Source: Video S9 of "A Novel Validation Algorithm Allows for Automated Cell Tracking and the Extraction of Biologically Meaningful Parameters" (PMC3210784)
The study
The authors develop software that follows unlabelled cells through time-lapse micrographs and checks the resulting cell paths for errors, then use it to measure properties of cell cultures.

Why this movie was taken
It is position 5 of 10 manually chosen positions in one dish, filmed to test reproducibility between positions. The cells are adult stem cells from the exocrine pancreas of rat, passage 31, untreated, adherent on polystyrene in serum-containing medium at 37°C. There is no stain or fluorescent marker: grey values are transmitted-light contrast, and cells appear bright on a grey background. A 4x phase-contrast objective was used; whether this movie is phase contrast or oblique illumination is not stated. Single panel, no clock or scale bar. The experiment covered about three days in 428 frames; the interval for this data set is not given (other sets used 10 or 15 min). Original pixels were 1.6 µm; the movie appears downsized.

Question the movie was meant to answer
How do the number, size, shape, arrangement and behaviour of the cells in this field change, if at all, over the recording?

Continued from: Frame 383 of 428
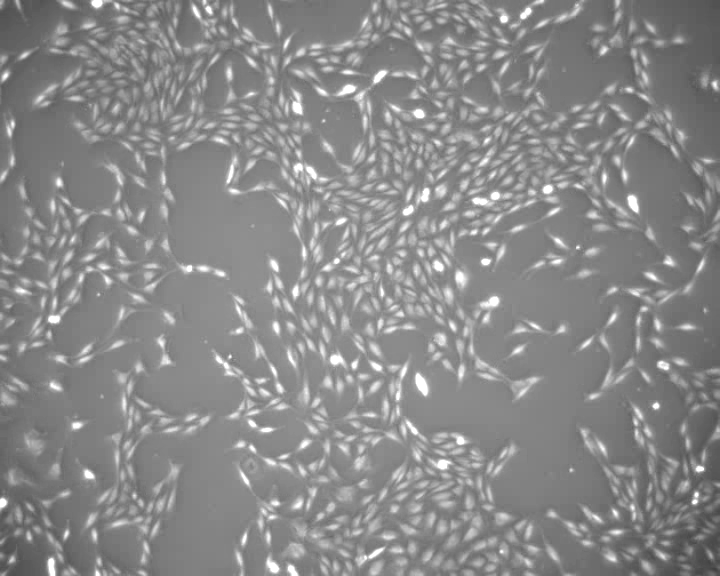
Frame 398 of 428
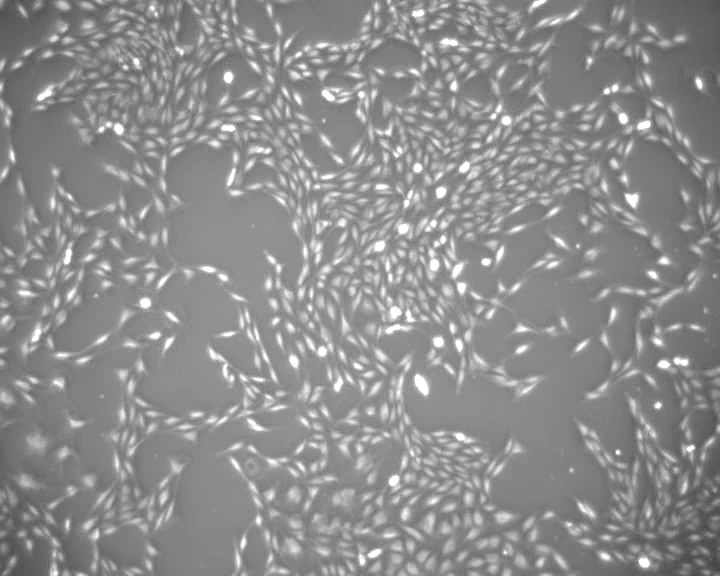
The central cluster enters another mitotic wave, now in its most crowded part, taking the population from about 1,000 to roughly 1,100 cells in about 2.5 hours (assumed interval). Three adjacent cells in its middle round together and within about 20 minutes become a row of small paired bodies; other cells round just below as these daughters flatten. This wave comes about 80–90 frames after the one around frame 310, or roughly 14 hours, within the range of the cycles followed earlier and suggesting that density has not yet lengthened the cycle much.

At the cluster's right edge, a bright pair becomes about four beads in under an hour, then stretches into a loose chain over free plastic, probably sisters dividing together. Fewer cells round in the upper-left colony, so families remain out of phase.

The body to the right that nearly parted becomes triangular without separating, again favouring changing attachment. The thick spindle, the sphere near the cluster's right edge and the shrunken sphere remain undivided.

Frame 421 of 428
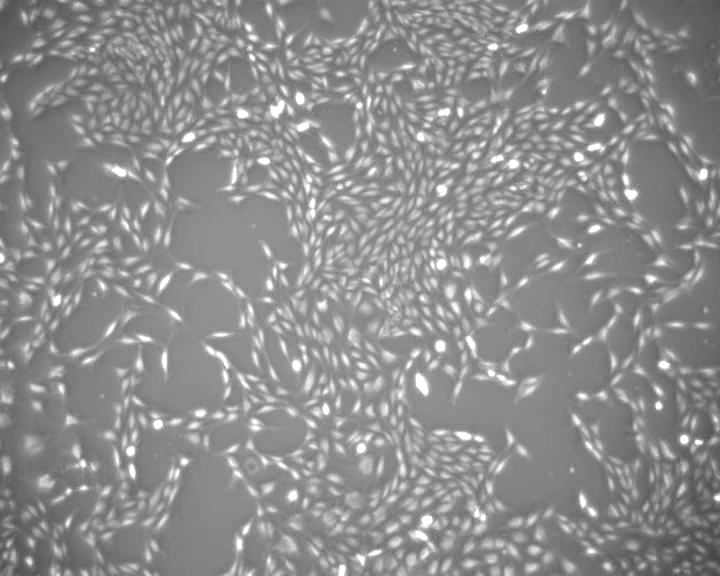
The central cluster completes its crowded mitotic wave and the daughters fit back into the sheet, taking the population to roughly 1,240 cells over almost four hours (assumed interval). Most spheres in its middle split and flatten, leaving small, slim cells in steep parallel rows, probably aligned by contact as they elongate. Few spheres remain there, more likely a lull between synchronized divisions than contact arrest, because division continues elsewhere. Around the small opening above the middle, right-border cells round and split, then mostly reflatten within about 40 minutes as left-border cells round. New pairs also appear in the right arm and lower colony.

Several spheres do not follow this course. One in the cluster's upper middle and one at its right edge stay round throughout, too long for normal mitosis. The thick spindle and shrunken sphere also persist, while the body to the right that nearly parted changes from triangular to round, again without separating.

The packing makes overlapping cells easy to miss, so this total is probably a little low. Open plastic still persists.

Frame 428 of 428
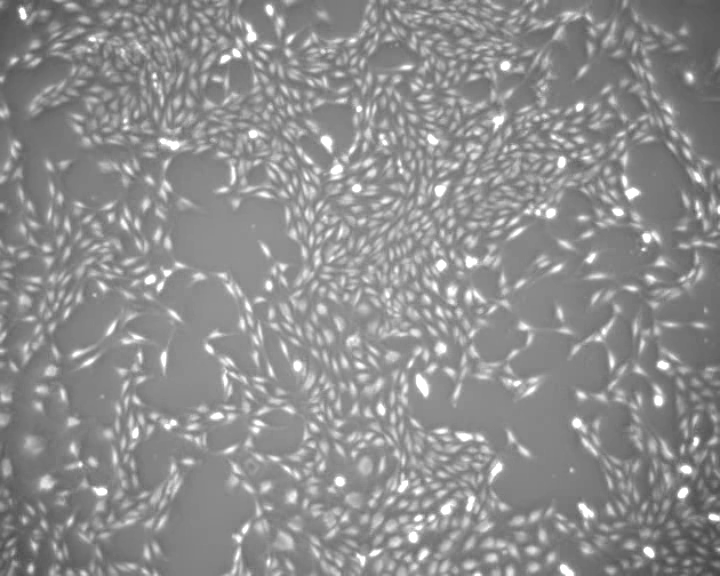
The culture ends still dividing, with no sign of stopping at contact, over what is probably just over an hour. In the crowded right arm of the cluster, the spheres seen earlier stretch into pairs and fade into the sheet within about 20–30 minutes, while new cells round close by and several split 10–20 minutes after becoming spherical. A sphere in the upper-left colony likewise becomes a small row of beads, and new ones form around the opening above the cluster's middle.

Above the right arm, one rounded cell becomes beaded, then faint and granular; blebbing daughters that are respreading or a dying cell could both look like this. Toward the lower right, the shrunken sphere enlarges about threefold in outline as a neighbouring spindle touches it; it may be swelling as it dies, or cell material may be piling onto it. The thick spindle and two spheres at or near the cluster's right edge still do not divide.

From about 70 cells, the field now holds roughly 1,300, with some hidden by overlap. That means just over four doublings, averaging about 17 hours each. The cells have become smaller, slimmer and locally aligned, yet open plastic remains.

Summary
These cells grip the plastic, crawl slowly, and divide by loosening their attachment, rounding, splitting and respreading. Times assume about 10 minutes per frame. At the start, about 70 mostly spindle-shaped cells lay scattered. By frame 140 (about 23 h) there were roughly 155, and limited dispersal had kept daughters in small chains and branched groups. Rounding to two bodies usually took about an hour (frames 98–104 and 113–117), while recovering a spindle shape could take about three. By frame 251 (about 42 h, roughly 385 cells), family-sized bursts of division had built strands and compact colonies. These had merged into a dense, locally aligned network of about 900 by frame 360 (about 60 h). At the end (about 71 h), roughly 1,300 smaller, slimmer cells surrounded rounded patches of open plastic, and some were still dividing. That is just over four doublings: the first took about 22 h, the middle ones about 14–15 h, and the last appears slower, at least 17 h. Serum probably sustained this growth; the movie does not test that.

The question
The movie answers most of it clearly, though late numbers are approximate. Cell number rises steeply (frames 1, 140, 251, 360 and 428). Arrangement shifts from scattered cells to chains, colonies and an incomplete sheet, with neighbours aligned. Shape varies through division: spindle, sphere, flat triangle, then spindle again (frames 106–140). Crowded cells end smaller in outline and slimmer, but a smaller outline need not mean less volume. Division persists in dense regions (frames 398–428), so complete contact arrest is absent. The late lengthening of the doubling time could be real slowing or overlapping cells missed in counting; the share of cells that are briefly round does not fall between frames 300 and 420. One position cannot show reproducibility, but positions 4 and 6 of the same dish, counted the same way, give 4.2 and 3.9 doublings with a similar slow start, faster middle and slower end. Individual migration and late lineages are only partly resolved, and the interval is assumed.

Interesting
First, sisters keep time with each other better than families do. In three families whose births are visible, sisters rounded about 50, 30 and 10 minutes apart after cycles of roughly 13, 16 and 10–11 h (frames 98–199 and 174–239). Separate groups also round in bursts at different times (frames 222, 310, 333). Similar sister timing is known in other cells and may reflect inherited regulators (PMC7018508). Three families are few; full lineage tracking with a FUCCI reporter would test it.

Second, two cells look as if cleavage failed. The large spindle below the central cluster rounds and pinches into two lobes around frame 129, but the seam fades by about frame 160; it then stays in place as one thick spindle, shortening by about 40% (frames 199–428). Another cell, right of the cluster, hangs as two bodies on a thin neck for about an hour and rejoins (frames 314–326). Neither is seen to divide afterwards. In other cells, failed cytokinesis can trigger p53 and p21 arrest (PMC5287111). Overlapping daughters or uneven attachment could mimic this; DNA, membrane, p21 and EdU staining would distinguish these. Separately, both sisters born just before the recording remain undivided throughout, one at times spread, one shrinking, suggesting a defect they share.

Third, cells pack into aligned sheets while rounded openings remain (frames 360, 428). Local birth with limited dispersal may suffice, or adhesion and tension along the borders may hold cells together. The pattern is clear, the mechanism uncertain; cadherin blockade, myosin inhibition and border laser cuts, compared with a growth-and-migration simulation, would test it.

